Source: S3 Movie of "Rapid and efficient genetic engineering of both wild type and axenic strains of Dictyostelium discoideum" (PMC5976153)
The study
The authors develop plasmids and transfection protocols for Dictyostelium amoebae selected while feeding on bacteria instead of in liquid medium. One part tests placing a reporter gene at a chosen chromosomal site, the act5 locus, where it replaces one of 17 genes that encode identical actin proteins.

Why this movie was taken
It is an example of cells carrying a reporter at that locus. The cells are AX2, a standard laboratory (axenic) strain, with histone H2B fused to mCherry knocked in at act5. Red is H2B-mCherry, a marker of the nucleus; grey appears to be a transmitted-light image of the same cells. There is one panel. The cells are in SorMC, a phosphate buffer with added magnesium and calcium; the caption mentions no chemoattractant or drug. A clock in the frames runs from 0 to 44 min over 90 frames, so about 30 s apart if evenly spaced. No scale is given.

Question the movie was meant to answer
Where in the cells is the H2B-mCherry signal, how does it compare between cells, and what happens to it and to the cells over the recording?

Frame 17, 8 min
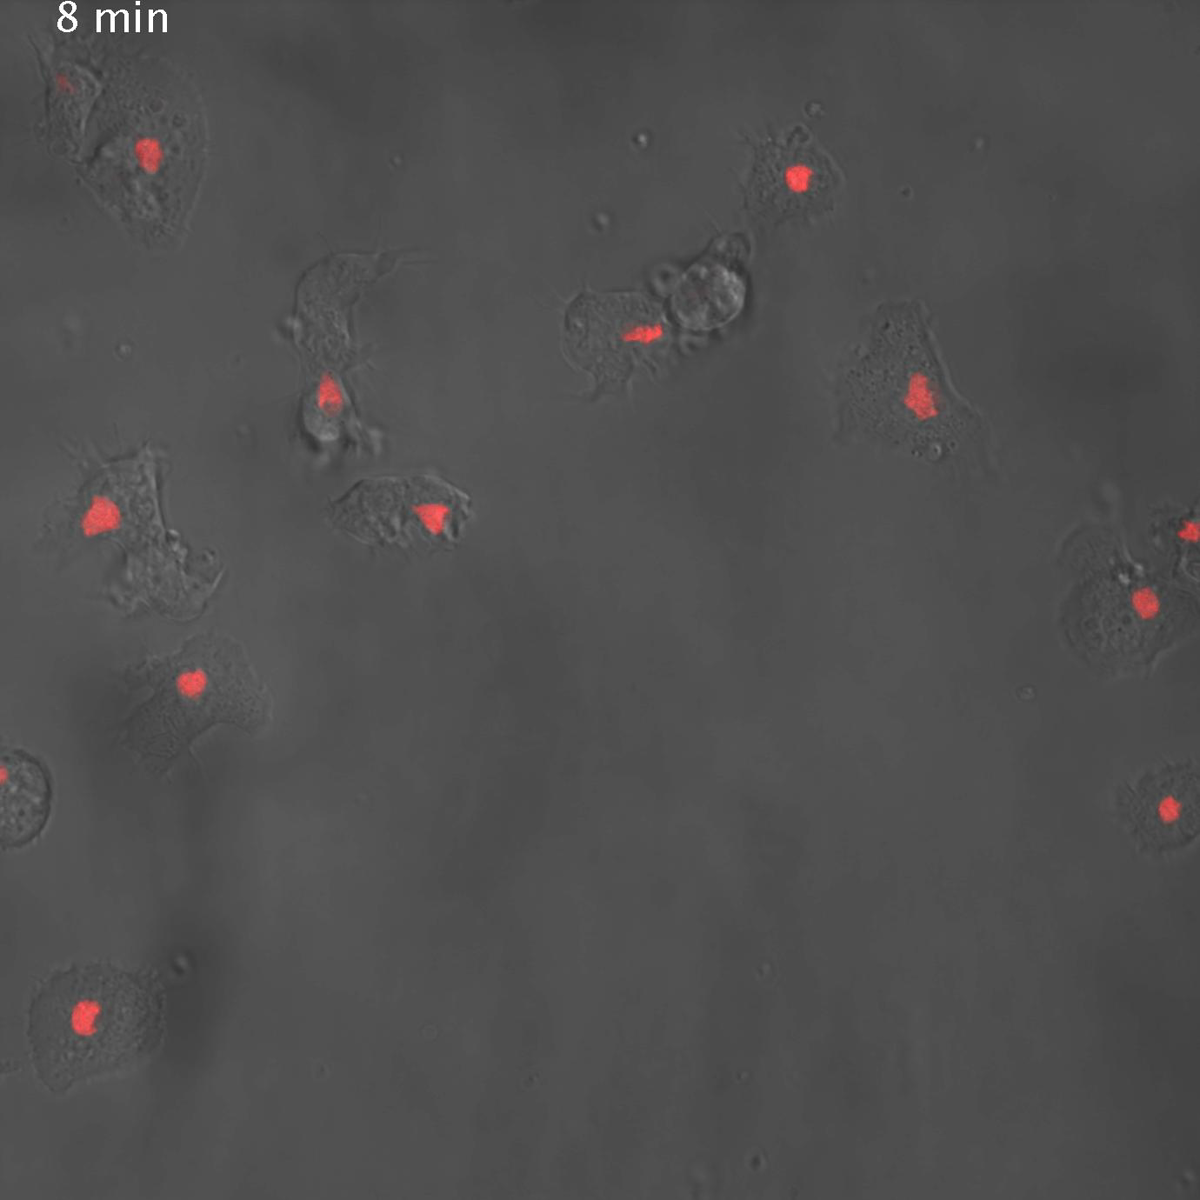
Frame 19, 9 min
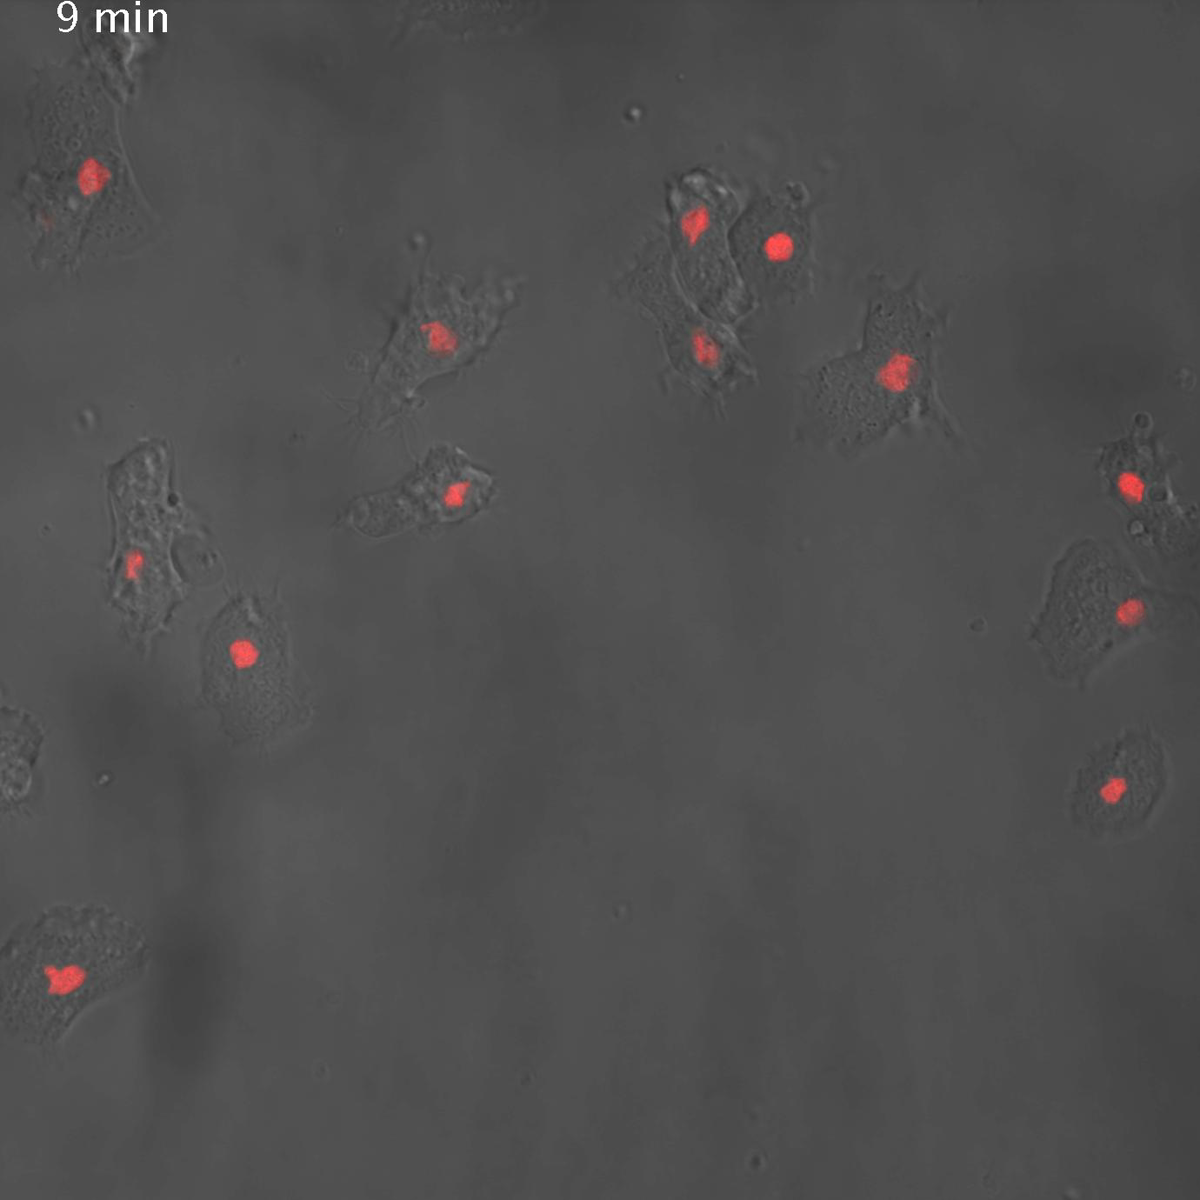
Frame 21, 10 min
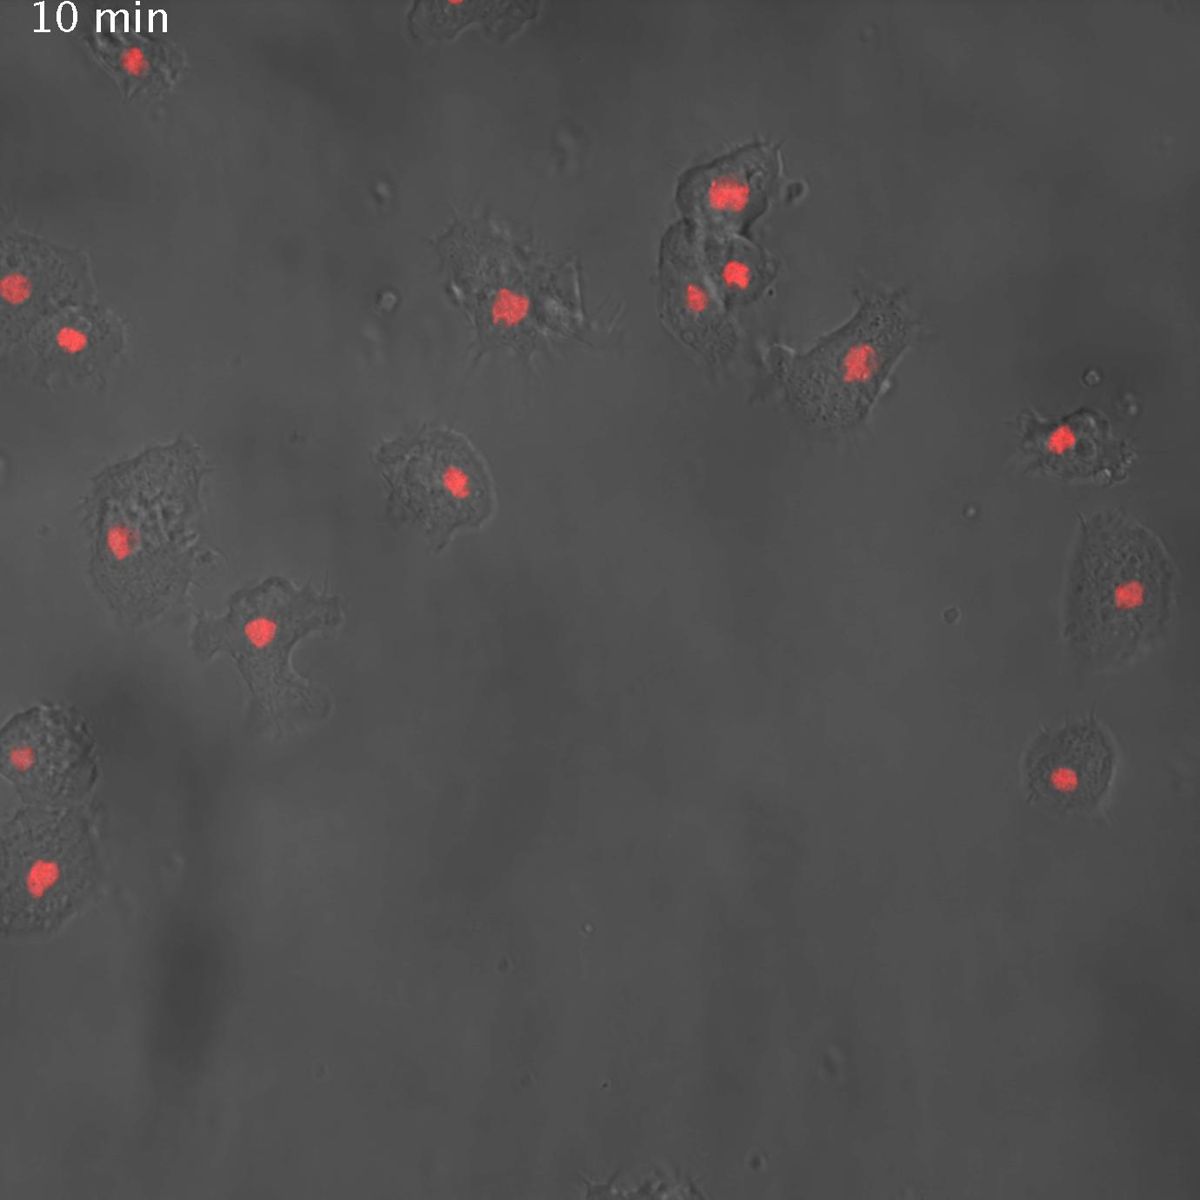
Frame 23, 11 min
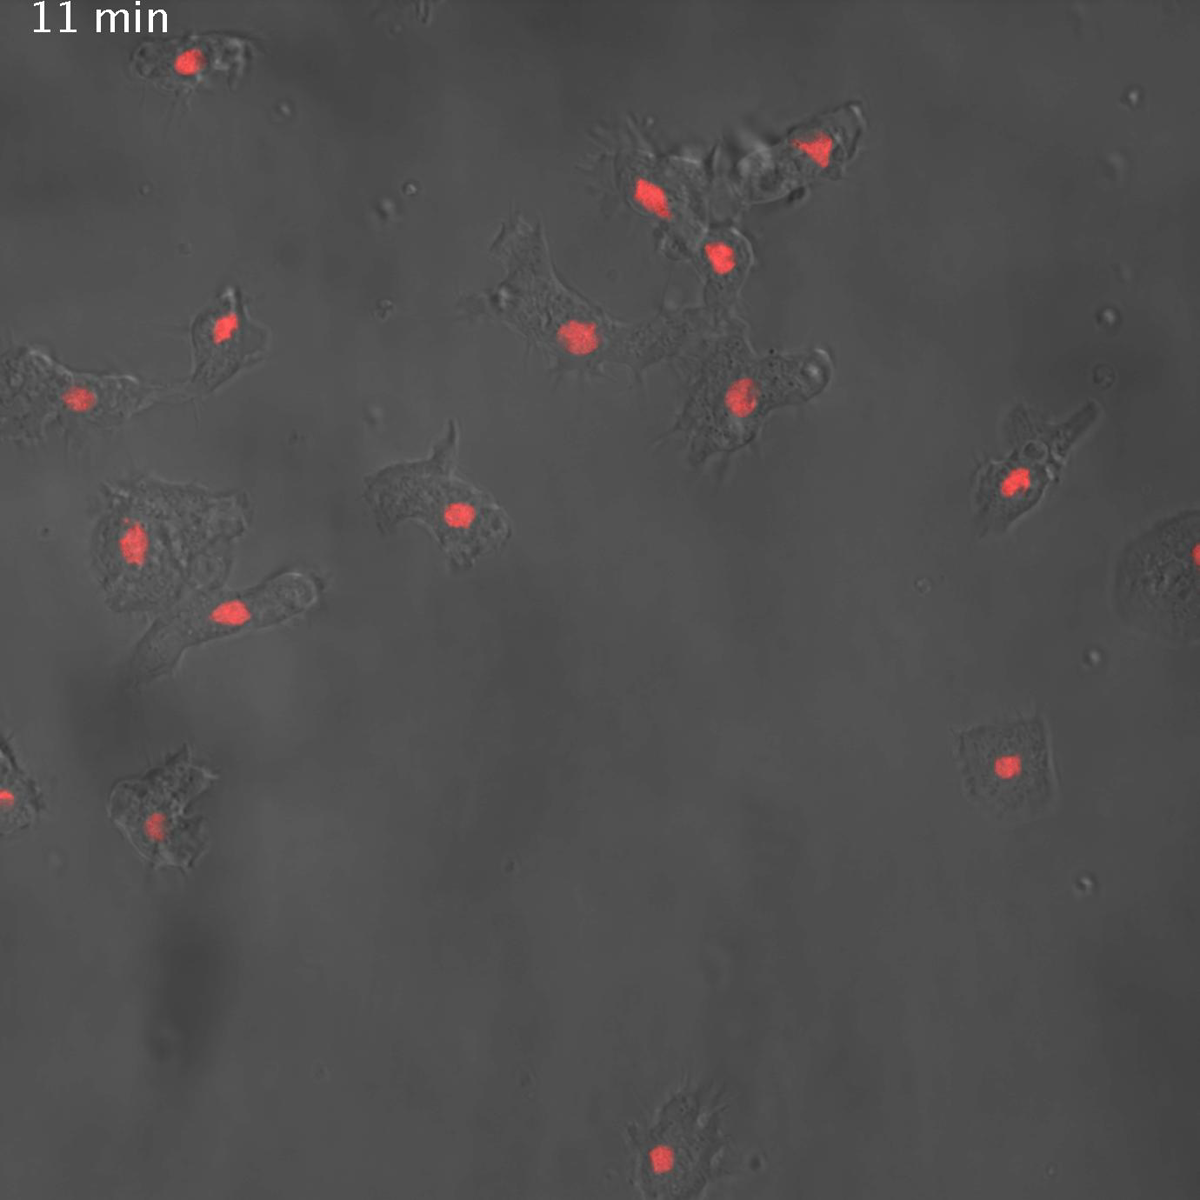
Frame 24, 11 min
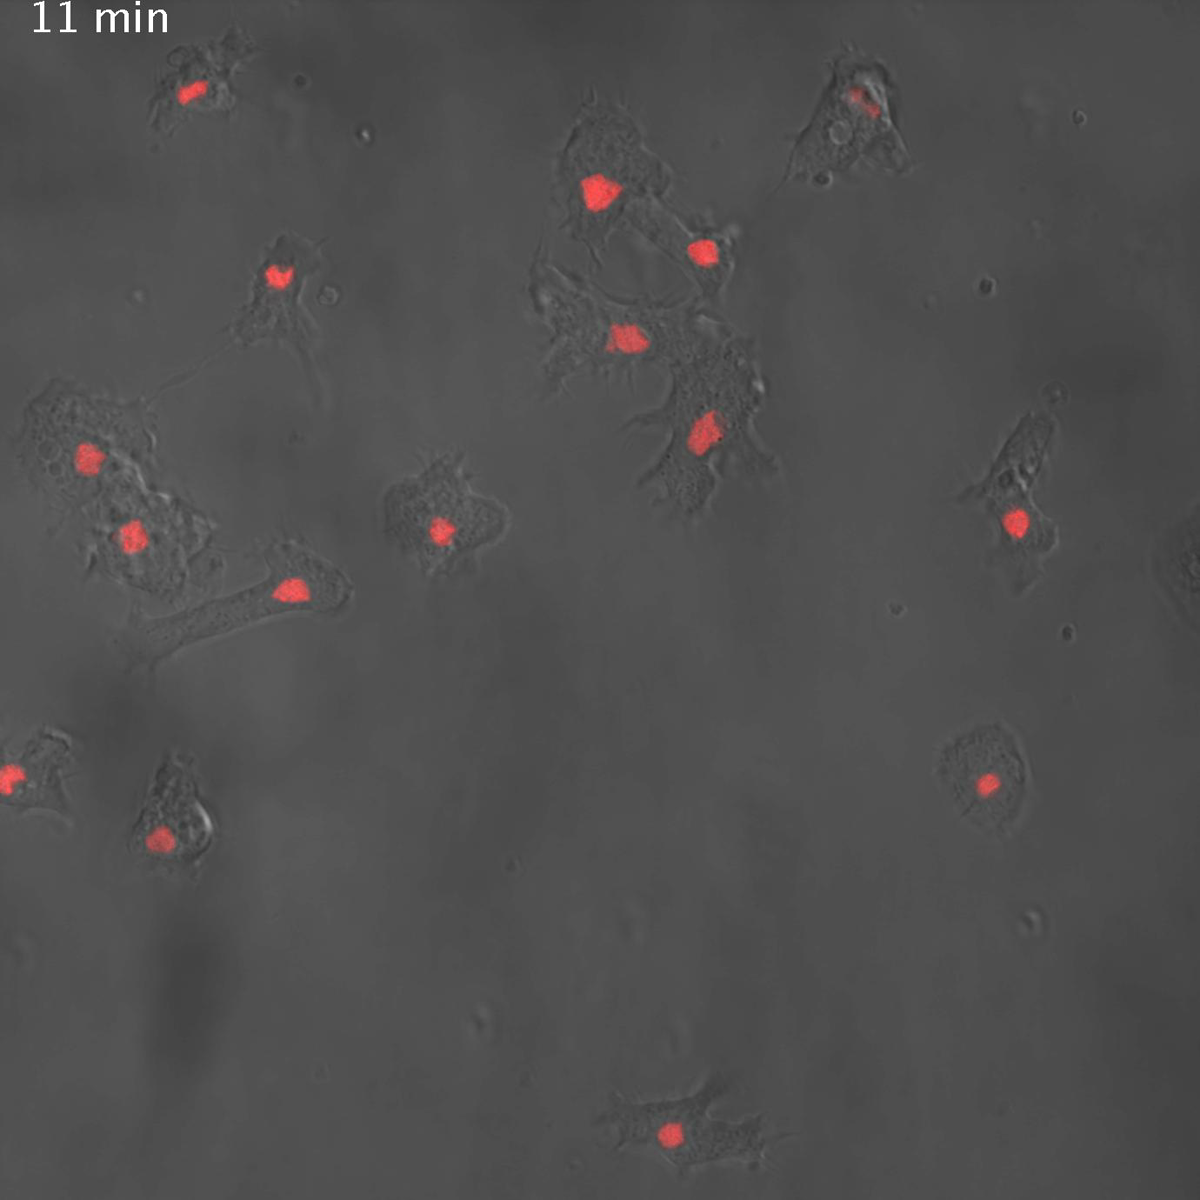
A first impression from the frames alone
One cell crawls in repeated loops of the same handedness, about 13-15 min per turn. Seen: following the pale nucleus through the contact sheets, the cell enters leftward (16-24), goes down (26-31), right (34-39), up (40-44), left again (46-51), down (54-59), right (62-67) and up (69-72). That is nearly two counterclockwise circuits, each roughly two cell widths across, with the centre drifting slightly left. Equivalent points recur about 26-30 frames apart (for example lowest point near 36 and 62, leftmost near 28-31 and 54-56). Frames 1-11 show the same order (down, right, up) before it leaves, so there may be a third loop partly out of view. At about 38 min it turns the other way. The notes treated it only as a slow neighbour. Known: unstimulated Dictyostelium usually turns by splitting or reorienting pseudopods, with reported tendencies to alternate left and right, so a sustained one-sided bias is not the expected pattern. Inference: a broad front with stable left-right asymmetry, or a front that slips steadily round the cortex, could steer the cell in circles. It kept its sense after a bright neighbour overlapped it near 31 min, so contact alone does not explain the turns. A random walk can make loops, and this is one cell.

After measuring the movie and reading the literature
One amoeba circles the same way repeatedly
One round, flat Dictyostelium cell (1 cell in 1 movie) crawled steadily counterclockwise for about 2.4 turns in 33 minutes and then reversed, an episode of "circling" of a kind already described in unstimulated Dictyostelium.

What cannot be said comes first. This is 1 cell in 1 movie; no other clean track is long enough to show two loops (longest 42 frames), there is no front marker, and no parental control. The cause and the frequency of the behaviour are untested.

What is seen is clear. A small, flat amoeba with a pale nucleus was followed in 84 of 90 frames. In frames 13-15 only part of its body was visible at the right edge, so its earliest loop is very probable rather than certain. Identity through three contact periods was checked by eye. Its heading rotated counterclockwise on screen by about 863 degrees between frames 3 and 69, close to 13 degrees per frame, a period of about 14 minutes. Frames 17-69 alone give the same rate. From about frame 70 it turned clockwise.

Is this more than a random walk? Its heading autocorrelation swings between -0.87, +0.84 and -0.93, while other cells forget direction within six frames. Fifteen of 15 four-frame turns went one way; in other cells successive turns agreed about half the time. Sign-flip tests give p of 0.005 or less in 11 of 12 block choices, 0.023 in the other. Against this, the cell was picked after the fact. Corrected for that, net rotation gives p from 0.004 to 0.09, and it is ordinary (0.4-0.8) beside erratic cells; one such track turned a net 557 degrees in 34 frames. The steadiness is unusual, the total is not. The background is fixed and other cells do not turn together; a slight downward bias of the population is small against cell speed.

A fixed left-right layout was tested by nuclear position. The nucleus sat inside the loop in frames 17-36 (14 of 14) but in only 4 of 14 frames in 43-56, and stayed left after the reversal. The preferred reading, that protrusion is renewed on one flank and travels round a weakly polarised cell, is an inference from the literature.

The source paper does not mention it in the text searched, Fig 5 or S6 Fig. The nearest paper, Li et al. 2008, describes circling and captions a continuous two-circle turn. Maeda et al. 2008 tied circular motion to a rotating shape pattern, also in vegetative cells, at 36-45 degrees per minute for 10-20 minutes. The present cell is slower, about 26, and longer. S1 showed no excess circling; S2 was not tested. It is one good example of a known episode.

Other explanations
1. Random walk with a run of same-side turns, 18%. For: one cell chosen after the fact; net rotation alone is ordinary with erratic turns (p 0.4-0.8) and p reaches 0.09 with persistence; no excess in S1. Against: steadiness and periodic heading autocorrelation.
2. Stable left-right asymmetry of cell layout, 10%. For: the nucleus lay left of the motion, inside the loop, in 14 of 14 usable frames in 17-36 (9.5 +- 1.4 px), and in 6 of 6 in 60-69. Against: in 43-56, turning the same way, it was -2.5 +- 1.5 px (left in 4 of 14), and in 70-83, turning clockwise, still +3.8 (8 of 9). An image-fixed mean offset of 5 px suggests part of it is a segmentation effect.
3. Steering by contacts, 5%. For: fast turning near frames 38-41 and reversal soon after the contact at 63-66. Against: roughly three quarters of the rotation falls outside contact frames (from a check values).
4. Flow, stage motion or identity swap, 2%. Against: fixed background, other cells not turning alike, contacts checked. Debris flow itself was not measured.

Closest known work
Nearest: PMC2358978 (Li et al. 2008), opened. Isolated unstimulated AX4 cells on agar. Same: circling is defined as adding or subtracting 2 pi per circle, and Fig 6B is captioned as a continuous transition from 0 to -4 pi, two same-sense circles; left and right turns are equally frequent, with alternation the usual habit. Differs: agar, AX4, tracks of hours, opposite sense in that example. The figure image itself was not viewed, only text and caption.
PMC2581918 (Maeda et al. 2008), opened: vegetative and starved cells show a "rotation" shape pattern, which they link to Li's circular motion of about 36 deg/min; rotating cells turned at 36-45 deg/min (n=13), patterns lasted 10-20 min. Differs: here about 26 deg/min for at least 27 min (frames 16-69), 33 min if frames 3-15 are the same cell.
PMC13710842, opened: KI mutants have a clockwise mean bias of 1.6-3.2 deg/min and a similar wild-type bias is cited; far smaller, and opposite to the on-screen sense here (true handedness unknown, image orientation not stated).
PMC3110194, opened: zigzag preference, the contrasting habit.
PMC9563996, opened: amoeboid to fan-shaped switching; no match for circling in the passages read.
PMC3305346: abstract only.
Left as new: only a slower, longer single example in AX2 in buffer.

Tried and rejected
Automatic tracking swapped the focal cell at frame 65 and was replaced by a checked track. Two body segmentations missed the lamella or kept too few frames; the third was used. Nuclear offset as a steering asymmetry did not hold. Debris-flow measurement failed with a software error and was not repeated. Population handedness: none found. Circling above chance in S1: none found. Total rotation as evidence on its own: rejected. Not possible here: front-marker imaging, parental AX2 control, dish rotation, and other tracks long enough for two loops.

